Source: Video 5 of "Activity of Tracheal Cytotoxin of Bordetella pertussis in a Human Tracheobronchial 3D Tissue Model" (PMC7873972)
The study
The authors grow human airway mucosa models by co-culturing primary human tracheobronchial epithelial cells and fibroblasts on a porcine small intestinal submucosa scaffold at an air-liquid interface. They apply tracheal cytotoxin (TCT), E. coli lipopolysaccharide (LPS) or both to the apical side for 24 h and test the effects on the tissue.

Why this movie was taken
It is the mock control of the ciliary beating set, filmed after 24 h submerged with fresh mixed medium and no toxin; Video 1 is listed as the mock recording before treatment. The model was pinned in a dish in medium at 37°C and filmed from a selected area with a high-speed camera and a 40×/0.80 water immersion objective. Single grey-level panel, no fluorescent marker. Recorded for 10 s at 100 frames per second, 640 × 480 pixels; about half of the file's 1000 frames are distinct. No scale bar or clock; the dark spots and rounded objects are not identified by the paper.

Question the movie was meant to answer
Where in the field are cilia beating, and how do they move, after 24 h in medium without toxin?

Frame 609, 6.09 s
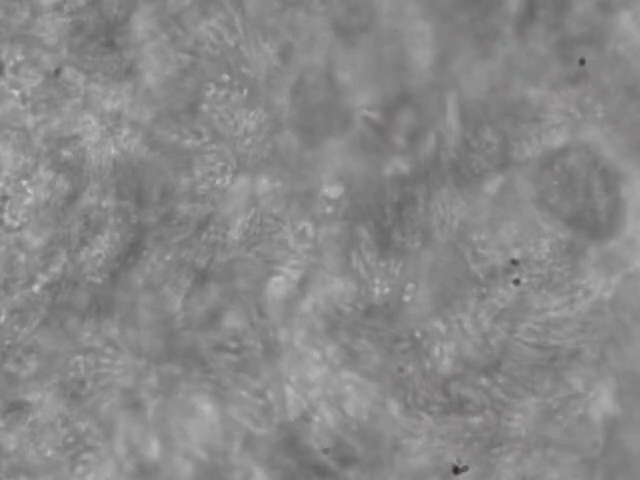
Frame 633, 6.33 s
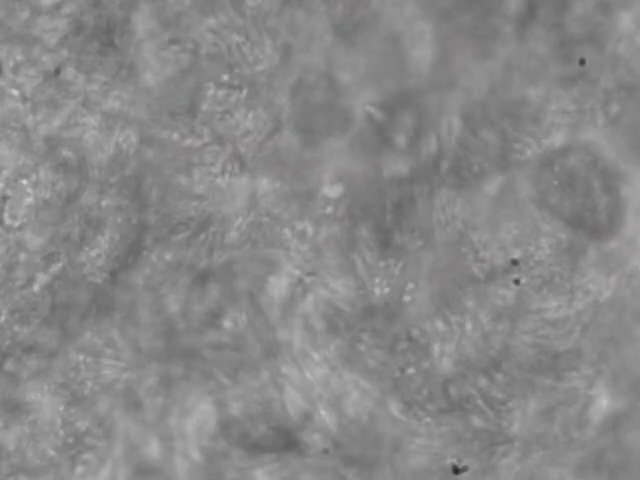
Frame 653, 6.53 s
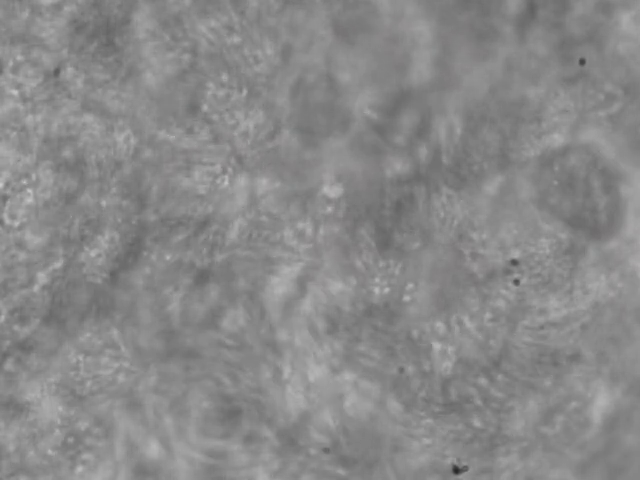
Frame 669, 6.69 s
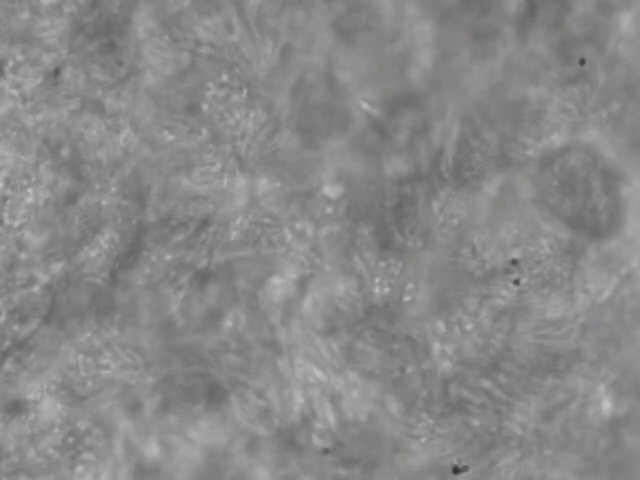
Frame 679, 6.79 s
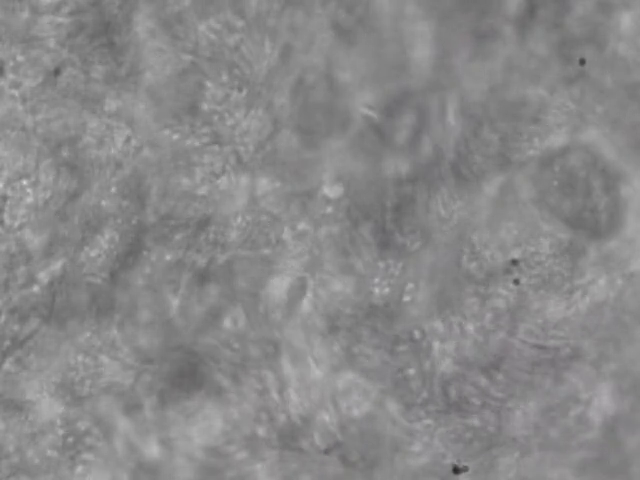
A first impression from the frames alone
The third body alternates between dark and pale at fairly regular intervals while travelling, as a tumbling object would. In the frames the body is dark near 6.3 s, faint around 6.53-6.56 s, compact and dark at 6.79-6.97 s, pale and stretched at 7.13 s, dark at 7.31-7.56 s, and lightening by 7.78 s. Dark phases therefore recur about every 0.5-0.7 s, judged by eye over only three repeats. The notes treat the first dimming and recovery as isolated depth or orientation changes. Taken together they suggest rotation of a non-spherical cell or mucus clump. A body in a shear layer is expected to tumble, so the rotation rate could report the velocity gradient just above the cilia. Bobbing in depth or uneven optical background remain alternatives.

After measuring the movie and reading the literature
Drifting clump seems to blink over patchy tissue
A drifting, out-of-focus clump seems to turn dark and pale as it crosses living airway tissue, but nearly all of the flicker comes from the bright and dark patches of tissue it passes over, because the clump stays dark throughout once the tissue picture is removed.

Not done or inconclusive first: the direct test for turning texture was inconclusive, and no other opened movie has such a body (0 of 5). The conclusion rests on one passage of one body, with the same relation in 3 of 3 bodies of this movie.

In the mock-treated airway model a blurred clump enters from below at about 5.8 s and is carried up and left over the beating cilia at about 178 pixels per second, leaving at the left edge by about 8.8 s. The first reader saw it turn dark, pale and dark again every 0.5-0.7 s and proposed tumbling in shear.

The alternation is really in the images. In a window moving with the body, raw contrast swings between about -7 and -27 grey levels, with a fitted period of 0.60-0.65 s.

It is mostly not the body's own. I made a picture of the tissue from frames without this body and moved the same window over it. The empty tissue gives nearly the same curve: r = 0.95 with backgrounds taken wholly before or wholly after the transit. The empty path has its own 0.64 s "period". Parallel paths 55 pixels away give r of 0.12 or less, and time-shifted backgrounds at most 0.51. With the tissue removed the body is dark at 88 of 88 time points, passing 88% of the light.

The test could have seen a real modulation: an injected 30% change at 0.6 s came back at the right period, as did synthetic axis changes.

Against this reading, the body is not perfectly constant. Density rises and falls once, the outline rounds up once (aspect ratio 1.68 to about 1.2), and a small shape wobble fits about 0.54 s in one analysis. The matching density signal is 3-12% with no stable period, against 43% raw. One change of depth or orientation is inferred, and slow or weak rotation is not excluded.

For the other two bodies r is 0.96 and 0.98, but the controls are weaker: time-shift maximum 0.83 for body 1, and one offset path 0.55 for body 2.

Neither the passages read nor the figures of this experiment in the source paper treat drifting bodies in this video or rotation. Published shear above human airway cilia comes from bead speed against height (PMC5510807).

Conclusion: real appearance, wrong cause. The flicker of this body should not be used to estimate shear. Static tissue should be subtracted before such bodies are followed.

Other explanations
1. Periodic tumbling causing the dark/pale phases: about 2%. Against: no modulation of the body's own density that could supply the swing; aspect ratio falls from about 1.7 at frame 645 to 1.05-1.3 after 675 instead of clearly alternating. The method can see such a signal: an injected 30% contrast modulation at 0.60 s was recovered at 0.60 s, R2 0.87, and synthetic axis modulation of 15-50% at 0.61 s. In its favour: in one analysis aspect ratio (amplitude 0.08), integrated density (8%) and area (12%) all fitted 0.51-0.54 s, R2 0.55-0.64, above the unmodulated synthetic for aspect ratio (0.014). That is about 2.7 cycles after detrending, and for density it did not keep its period in 20 re-measurements.
2. Weak true rotation with small optical effect, under the background flicker: not excluded. The direct test of turning texture was inconclusive.
3. Bobbing in depth: not the cause of the alternation. One slow depth change may explain the density hump (about 60%, inferred).
4. A single slow reorientation at frames 645-680 (aspect ratio 1.68 to 1.19): about 25%; defocus could do the same.
5. Repeated frames or compression: unlikely. No two consecutive kept frames are identical (minimum mean difference 2.6 levels), and the empty-path null is flat.

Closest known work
PMC5510807 (opened, passages only): brightfield high-speed video of human nasal ciliated edges, micro-beads tracked to give a parabolic velocity profile and the wall shear stress. Same: cilia-driven flow and its shear read from drifting objects. Different: side view and translation of beads, no use of rotation in the passages read. PMC5510810 (abstract opening only) is its model. PMC5082759 (abstract opening only): bacteria reorienting under flow shear near a surface, a different system. My six searches returned no report of this apparent-contrast effect on ciliated tissue, but inherited background contrast is ordinary transmitted-light optics (established knowledge). Nothing biological is left as new.

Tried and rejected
Rotation of internal texture by polar cross-correlation: inconclusive. Peak correlation on the body (about 0.3) was little above noise only (0.22), although a rigid rotating synthetic patch was recovered in size, with the opposite sign convention. Not counted as evidence against rotation. Residual periodicity in integrated density (0.54 s, 8%): unstable in 20 combinations of disc, ring and background (0.47-0.90 s, 3-12%); for large discs the residual correlated with the background, up to r 0.64, but for small discs it did not. Simple multiplicative absorption does not remove all of it. Body 2's slope of 1.02 and body 1's 0.88 fit weaker absorbers only roughly. Other movies first by montage, then by drift-corrected blob search with injected positive controls.

